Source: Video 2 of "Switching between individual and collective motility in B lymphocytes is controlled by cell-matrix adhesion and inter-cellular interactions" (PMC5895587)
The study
The authors film human B lymphocytes (the EBV-transformed JY line and primary blood B cells) on surfaces coated with extracellular matrix proteins, track them alone and at high density, and test how contact with the matrix and with other cells relates to their movement.

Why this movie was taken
It belongs to the part on differences between individual cells. JY cells stably expressing the actin reporter LifeAct-GFP migrate over fibronectin at low density. Three modes are overlaid: brightfield (grey), widefield LifeAct-GFP (green, actin in the cell cortex and protrusions) and TIRF LifeAct-GFP (purple/magenta, actin at the contact with the matrix). The movie appears to join several sequences of different cells; the first carries the printed label "Poor attachment", which refers to contact with the matrix. The paper gives 10 min of imaging per cell and 10 s between images for live videos; no clock is visible in the frames seen. Scale bar 10 µm (printed in the last frame).

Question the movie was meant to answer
How do individual cells differ in their actin-rich contact with the matrix, their shape changes and their displacement, and is there any relation between these?

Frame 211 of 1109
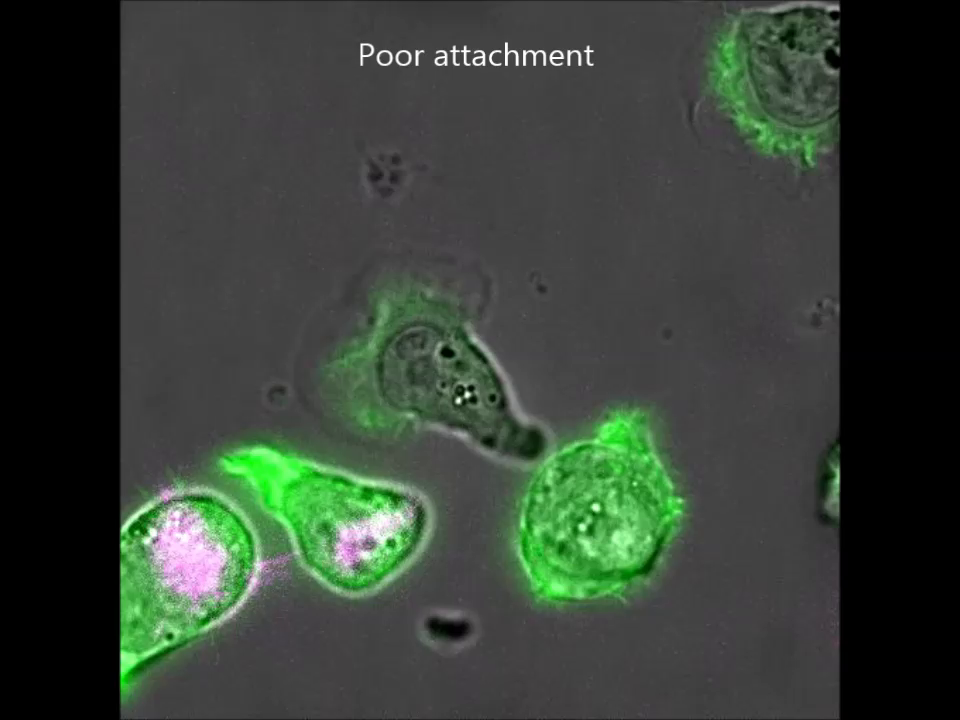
These JY B cells crawl by coupling a contractile actin cortex to changeable protrusions. In lymphocytes generally, actin polymerisation extends the front, myosin II contraction pulls in the rear, and integrins binding fibronectin can provide grip, though weakly attached cells can still change shape vigorously. Widefield LifeAct-GFP reports actin throughout the cell, while TIRF picks up only actin within roughly 100–200 nm of the matrix, so the overlay can test whether close contact goes with shape change and displacement.

The cells already differ. The central cell is polarised, with a broad actin-containing lamella beside the nucleus and a narrow, vesicle-bearing tail, probably a uropod, reaching close to a rounded neighbour. It shows no clear TIRF signal, though its reporter is dim. The rounded neighbour makes the stronger case for poor contact: its cortex and ruffles are rich in LifeAct, yet TIRF detects almost none at its base. By contrast, two nearby cells have TIRF-positive actin under their bodies, and fine TIRF-positive strands lie between them, perhaps retraction fibres or filopodia. The pear-shaped one of this pair concentrates widefield actin in a narrow extension that lacks TIRF signal, so its protrusion is apparently not closely apposed to the matrix. Direction of travel cannot yet be judged.

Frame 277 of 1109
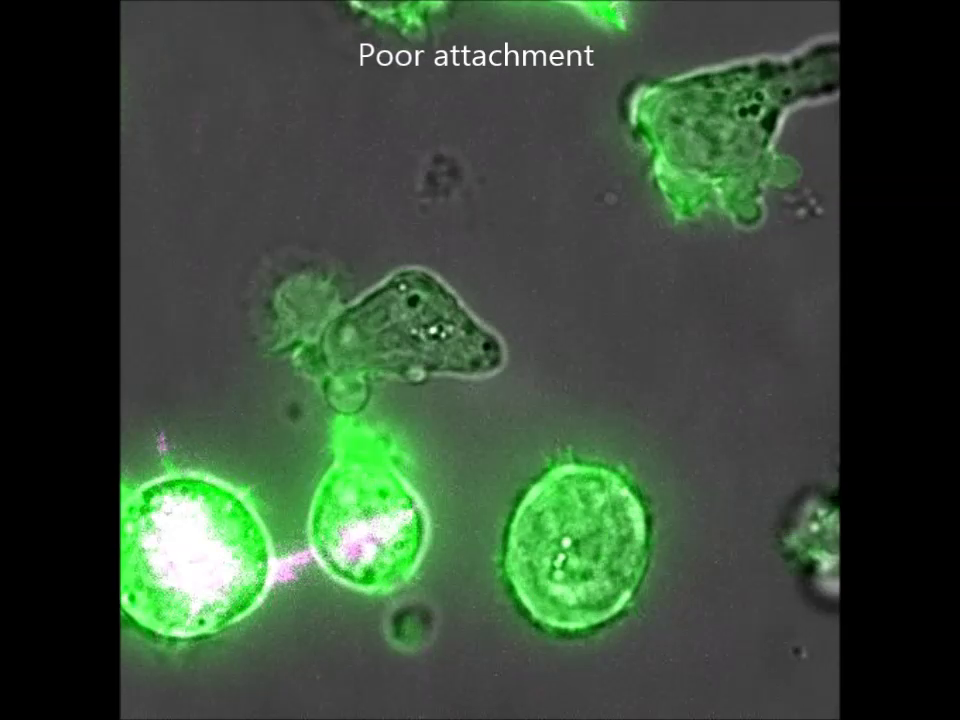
The cells without detectable TIRF actin now travel, while the two with a TIRF-positive base stay put, so large contact and displacement separate in this small group. The central cell shifts its body modestly away from the rounded neighbour, withdrawing its tail behind a lamella that repeatedly ruffles and reshapes. The polarised cell entering from the field edge goes farther, trailing a long tail, which argues for active crawling rather than passive drift. Late on, both sprout smooth, round blebs at the front, probably where contractile pressure pushes membrane off the cortex.

The rounded neighbour loses its ruffles and barely shifts, so weak contact alone does not produce travel; polarity is probably needed too. The pear-shaped cell retracts its first extension, briefly extends on the other side, then protrudes toward the central cell, all around a TIRF footprint that holds its place to within about 1 µm, as if tethered. Its partner rounds up as its TIRF signal intensifies, but its widefield LifeAct brightens alongside, so the whole cell may have gathered actin rather than only its contact side. The strands between them persist.

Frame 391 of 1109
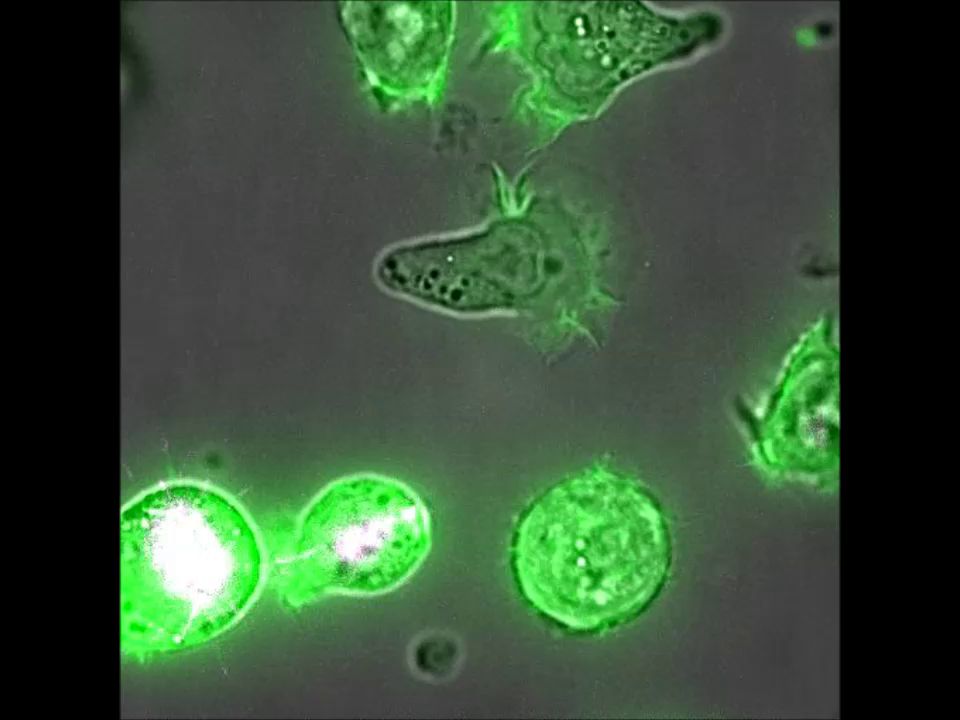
The central cell rebuilds its polarity rather than simply moving on. Its blebbing front is abandoned as a second protrusion forms at its side, the body briefly pulls in compactly, and then a broad, spiky lamella spreads there. Front and vesicle-filled tail swing round together until the axis is nearly reversed, a turn probably driven by new actin assembly and relocated myosin contraction. With no detectable TIRF signal throughout, this needs little close actin contact; after turning, the spread lamella yields only modest displacement.

The other polarised TIRF-negative cell, its tail shortening, travels about a body length. It ends close to the central cell with a fine strand reaching toward its spikes, though contact is unproven. The rounded neighbour only ruffles in place.

The pear-shaped cell withdraws its protrusion, rounds up, then extends toward its partner, its TIRF footprint barely moving, which strengthens the tether reading. A ruffling cell newly entering has a small TIRF patch, so limited contact may still permit movement.

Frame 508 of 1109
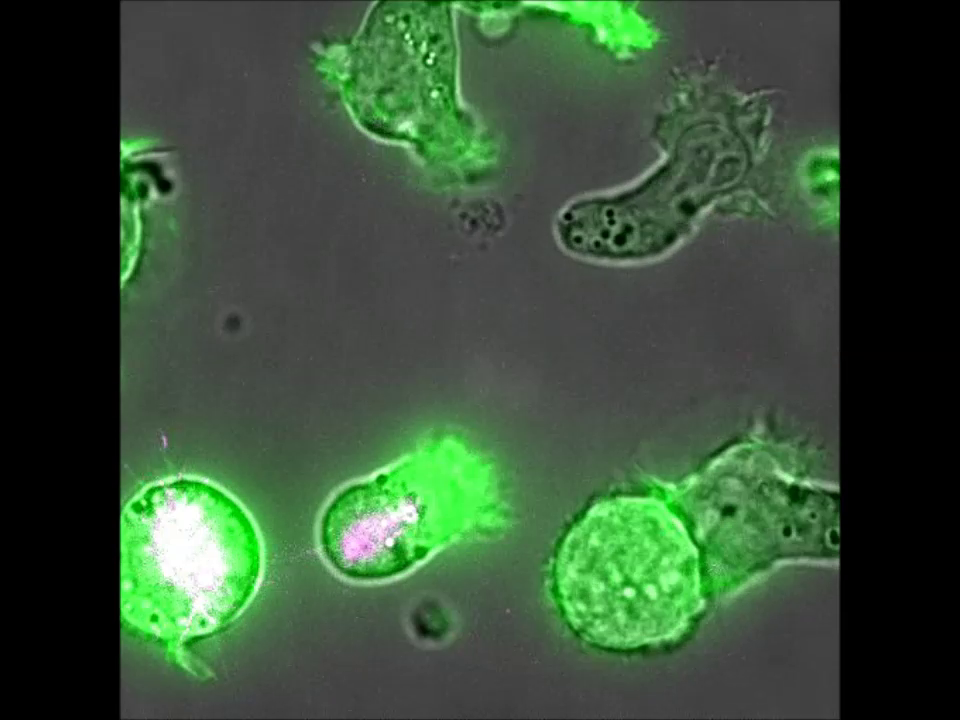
The central cell now converts its new polarity into travel: its tail follows for about 18 µm in 4 min, roughly a body length away from its former tail side, along a steady curve. The lamella keeps reforming ahead of the nucleus while the vesicle-filled tail follows, probably pulled in by myosin, still without detectable TIRF actin.

The pear-shaped cell is just as dynamic but goes nowhere. It extends two opposed protrusions, withdraws both in turn, then commits to one broad, actin-rich lamella facing away from its partner. That lamella lacks TIRF signal; the contact patch stays under the rear body, moving by no more than about 2 µm, so the tether, rather than lack of protrusion, probably limits it. The strand to its partner has faded by the end.

A polarised cell arriving from the edge, without clear TIRF signal, extends a fine strand and then abuts the rounded neighbour, which shifts by about 3 µm within 10 s, partly toward it, while the tethered pair stays still. The weakly attached neighbour may have been pulled, but it had already wobbled by about 2 µm before contact, so this is not proven.

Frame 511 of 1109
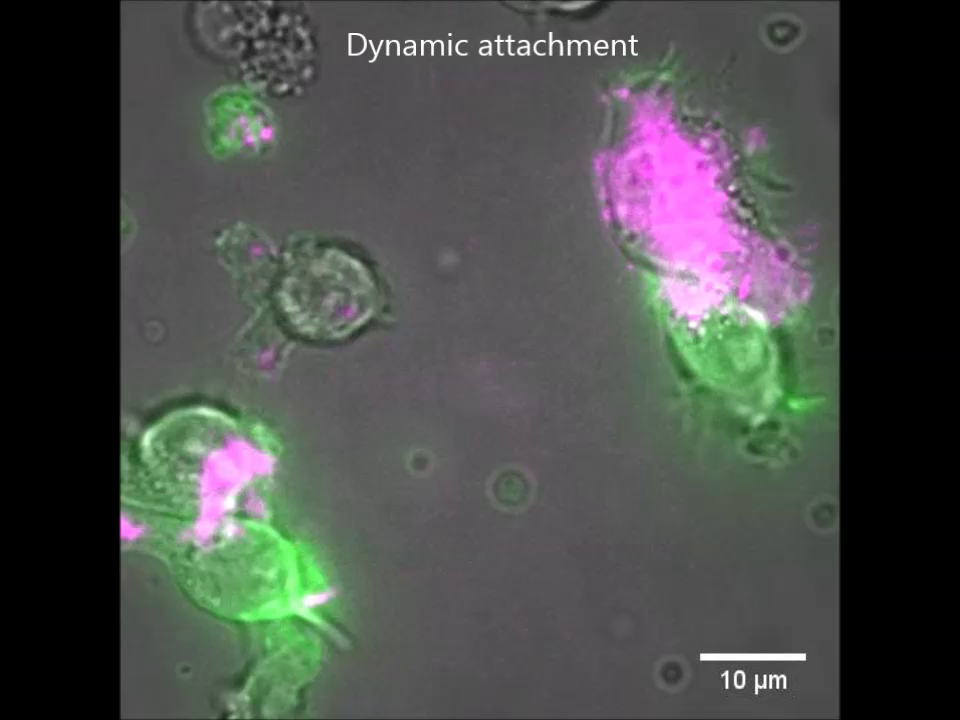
The film now cuts to different cells, labelled "Dynamic attachment", so nothing here continues from the earlier ones. These cells place actin close to the matrix in distinct zones. In the largest, an elongated profile about 35 µm long that may be two overlapping cells, TIRF LifeAct fills a broad, spiky-edged region but stops abruptly at a rounded body that still has widefield actin. That body is probably held above the evanescent field, while the spread region is pressed onto fibronectin, probably through integrins.

A rounder, dimmer cell shows the opposite extreme: two protrusions each carry a small TIRF spot, with another under the body, suggesting local touch points rather than one broad footprint. In the clustered cells, a patch lies near the cell–cell boundary and a separate streak sits at a spike, so contact is again regional.

Such separate zones could let a cell grip in one place and release in another, but turnover and travel cannot yet be judged. TIRF brightness may not be comparable between sequences.

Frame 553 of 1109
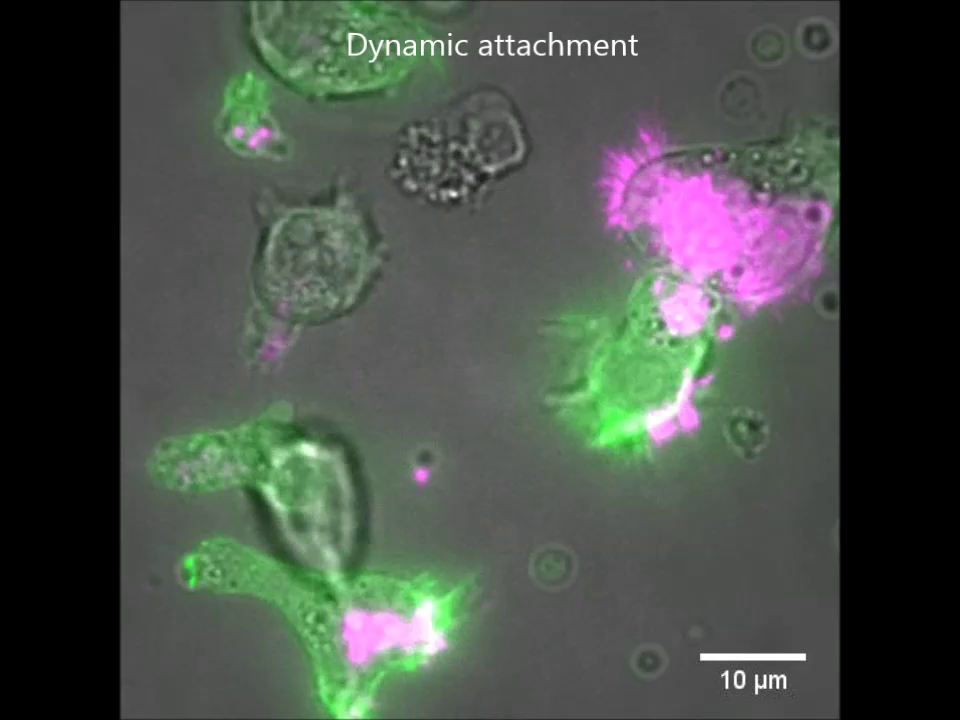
The two clustered cells remake their actin contacts as they move, so attachment here is a cycle rather than a fixed tether. The lower cell crawls more than a body width: TIRF LifeAct under its body breaks into patches and largely disappears, new patches form behind the advancing lamella, and the rear patch is lost last as the tail is drawn forward. Presumably integrins engage near the front while myosin contraction helps release the rear.

Its partner's broad contact shrinks, fragments and nearly vanishes. The body then rounds up out of focus, as if lifting off, and stretches toward the crawling cell, which may be pulling it.

The elongated profile now resolves into two cells. One keeps a persistent central footprint while its contact area spreads to the opposite side. The other swings a spiky lamella around with little TIRF signal, then gains a contact at its margin late. The dim cell withdraws one protrusion but keeps the other's TIRF spot nearly in place and barely travels, so contact turnover, more than contact area, may matter for displacement.

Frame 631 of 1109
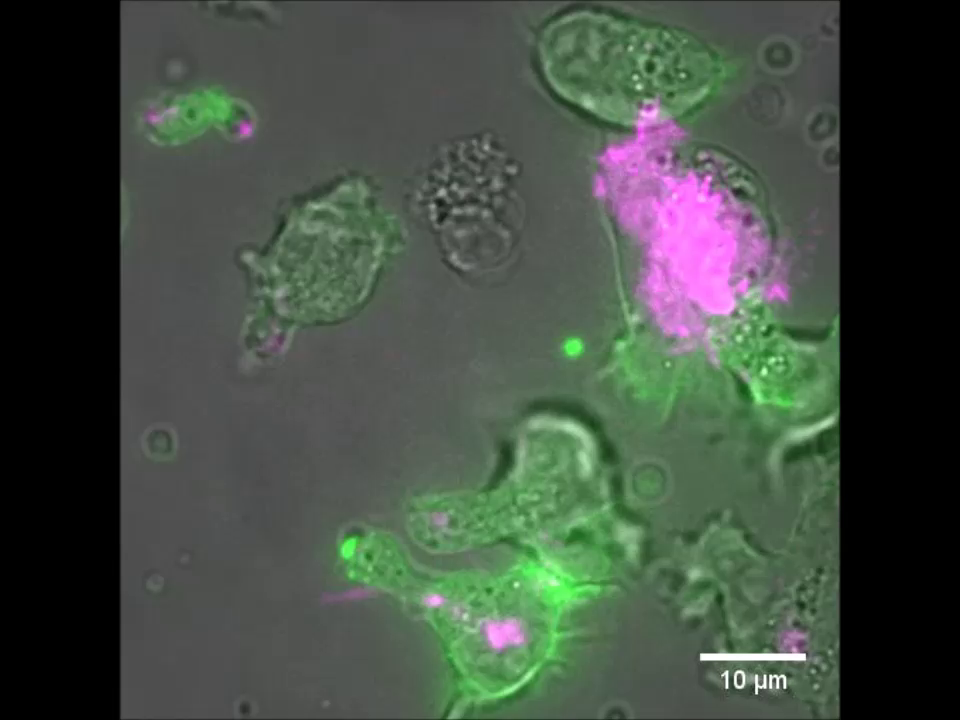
The clustered pair now travels together by repeatedly making and dropping actin contacts. The lower cell's broad TIRF patch splits in two, rejoins, then breaks up and vanishes under the forward body; a new one appears there while remnants persist behind. It also pulls in a side protrusion, leaving one front, and its tail advances about 15 µm in 2.6 min. A streak left beside its tail fades, perhaps a retraction fibre.

Its partner does not look simply towed, as I suggested: its raised body settles, gains a large TIRF patch, fragments it, and lifts again without it, while its tail advances roughly 25 µm. It probably generates its own traction, though mutual pulling remains possible.

The cell with the largest footprint reshapes this contact but stays put. Its neighbour loses its margin contact and swings its body around it. The dim cell's body keeps deforming around one nearly fixed, faintly TIRF-positive protrusion, so even a small contact may act as a tether if not released. A second dim, thinly spread cell enters from the edge with a broad TIRF patch that shrinks to small spots. Together these cells strengthen the case for turnover over area.

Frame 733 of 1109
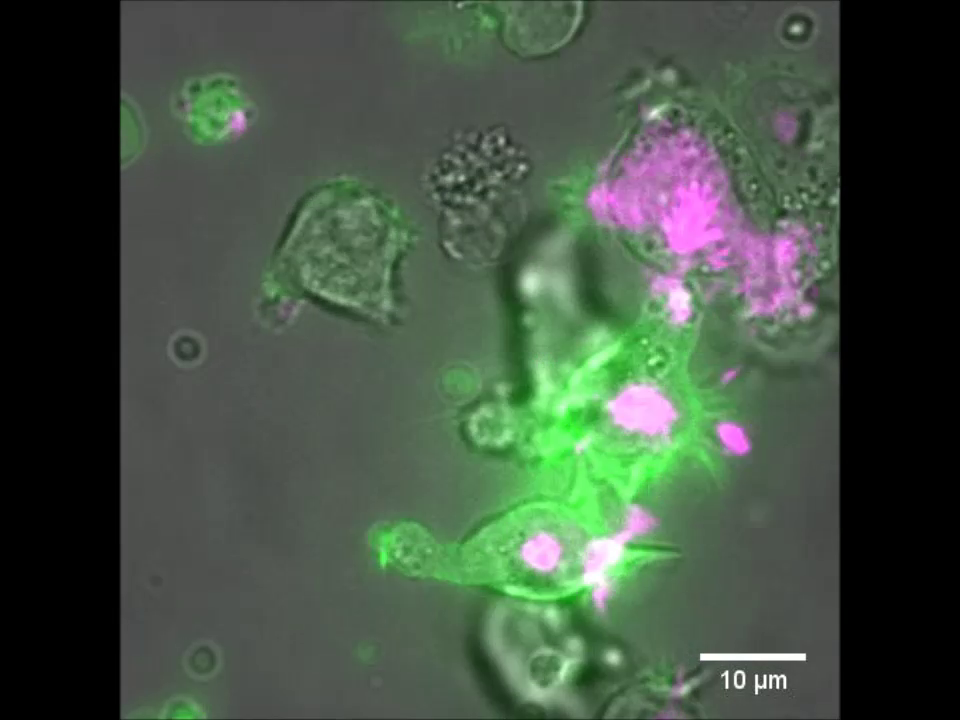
Attachment is now switching on and off at the scale of whole cells. The neighbour of the large-footprint cell, which had little TIRF LifeAct, stretches away from a rear contact beside that cell and sends a thin, raised process to the clustered partner. It then flattens within about 20 s over a large TIRF patch, with spikes all round. This sudden gain of contact suggests the body was lowered onto fibronectin and spread, probably through integrin engagement, while the rear contact stays nearly in place.

The partner does the reverse: its small tail contact disappears, then its body lifts out of focus and stretches along the newly spread cell, perhaps held by it. The lower cell's tail advances only about 3 µm while spots persist in its neck; a new patch builds at its actin-rich front before those spots vanish, though some of it may belong to the spread cell.

The dim, thinly spread cell, perhaps two in close file, is the best traveller. It moves roughly 40 µm past the cluster and along the flank of the large-footprint cell over small, shifting TIRF patches, the clearest case of travel on modest contact that is renewed. The large-footprint cell stays put, and the older dim cell still pivots on its faint protrusion, both consistent with tethering.

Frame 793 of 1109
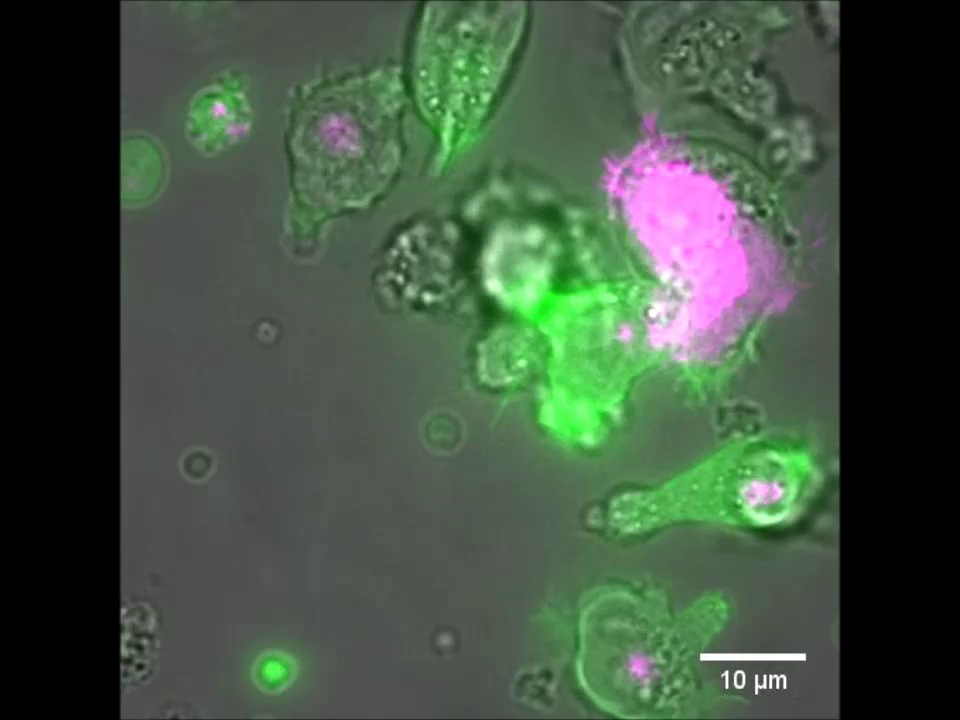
The lower cell resumes travel without its raised partner: its tail advances about 20 µm in 2 min, so the earlier slowdown was a pause. Separate TIRF LifeAct patches extend from tail to front, then the rear ones disappear as it leaves, keeping one patch under the body. This fits cyclic grip and rear release.

The newly spread cell loses its broad contact, elongates, makes new contacts at its front and under its body, then loses most of these and pulls back. Its persistent rear contact, beside the large-footprint cell, probably tethers it. That neighbour joins its contact zones into one larger, brighter footprint and stays put.

The dim cell offers the clearest release: its body swings around the protrusion, whose faint, intermittent TIRF signal fades, then a TIRF patch of up to about 15 µm² appears under the body while the protrusion is drawn in by about 4 µm. By contrast, an entering cell shows one small TIRF patch for about 10 s, then turns its leading side into a tail and heads back toward the edge without detectable signal, so lasting close actin contact is not essential for movement.

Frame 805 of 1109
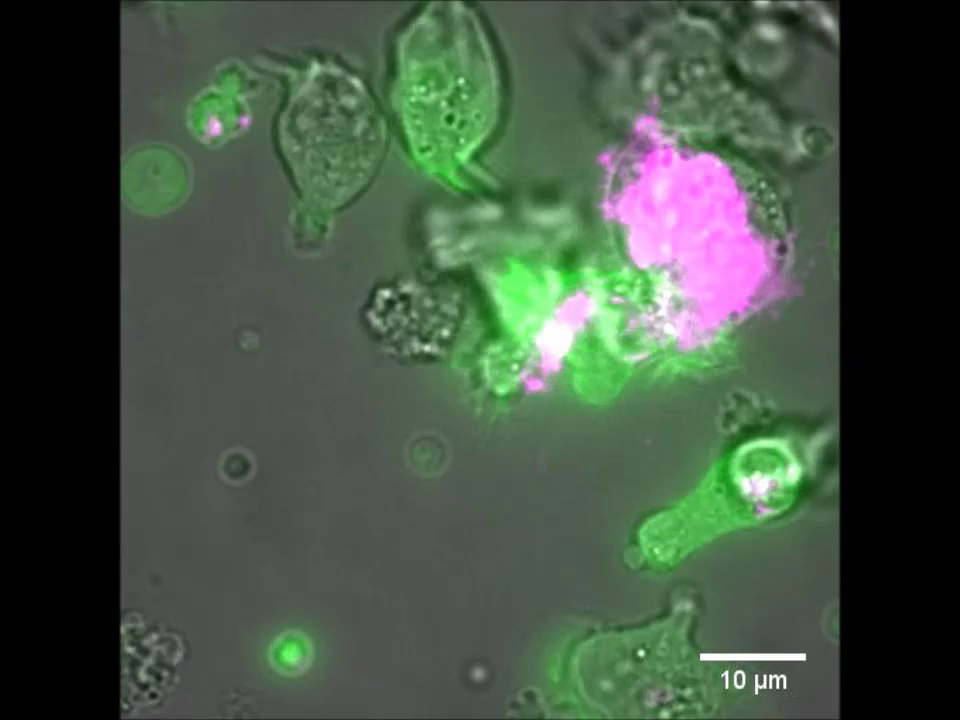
Contact is rebuilt within the cluster while other cells lose it, again in separate zones. Where the raised partner overlaps the tethered spread cell, a small TIRF LifeAct patch grows into curved patches, then becomes an oblique band about 10 µm long. Part of one cell has probably been pressed onto fibronectin with new actin assembly, but I cannot assign ownership. Meanwhile the spread cell's free protrusion pulls in by about 4 µm, and the partner's raised end stretches farther out of focus, so the new grip brings reshaping rather than clear travel.

The lower cell swings and slightly shortens its tail around a nearly fixed contact under its rounded body, probably by cortical contraction. The dim cell loses its body patch early, narrows and extends spikes opposite its tail, yet the tail barely shifts; losing contact does not immediately release it into movement. The entering cell has stopped heading outward and shifts slightly back, so that departure was not sustained. The large-footprint cell stays put.

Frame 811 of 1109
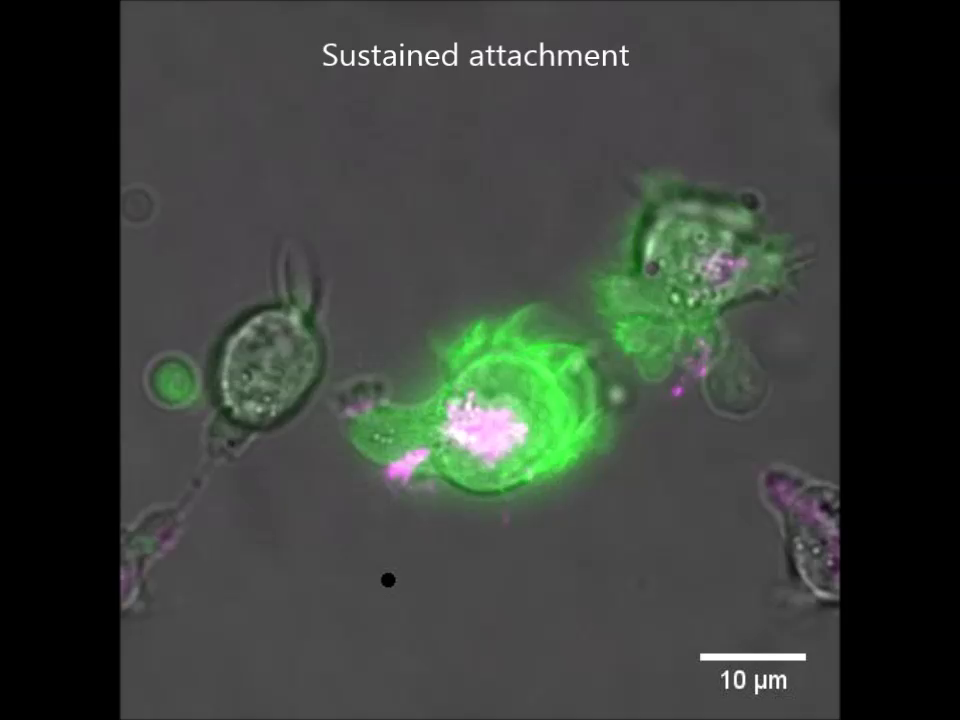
The film cuts again to different cells, labelled "Sustained attachment", after no visible change in the previous group. One frame cannot show how long contact lasts, so the label remains to be tested.

The central cell separates its contact from its most active-looking cortex. TIRF LifeAct forms a compact patch about 8 µm wide under the body, toward the tail, plus a streak beside the tail. The tall, spiky ruffles on the opposite side are rich in widefield actin but lack TIRF signal, so they are probably raised off the fibronectin. If the patch persists, it could anchor the cell while actin assembly and cortical contraction reshape the free side.

Its ruffled neighbour has only a faint patch and a few spots below its folds. An oval cell shows no clear TIRF signal, but a thin strand runs from its tail to a TIRF-positive edge cell, perhaps a membrane tether. "Sustained" therefore need not mean extensive contact, or apply to every cell here.

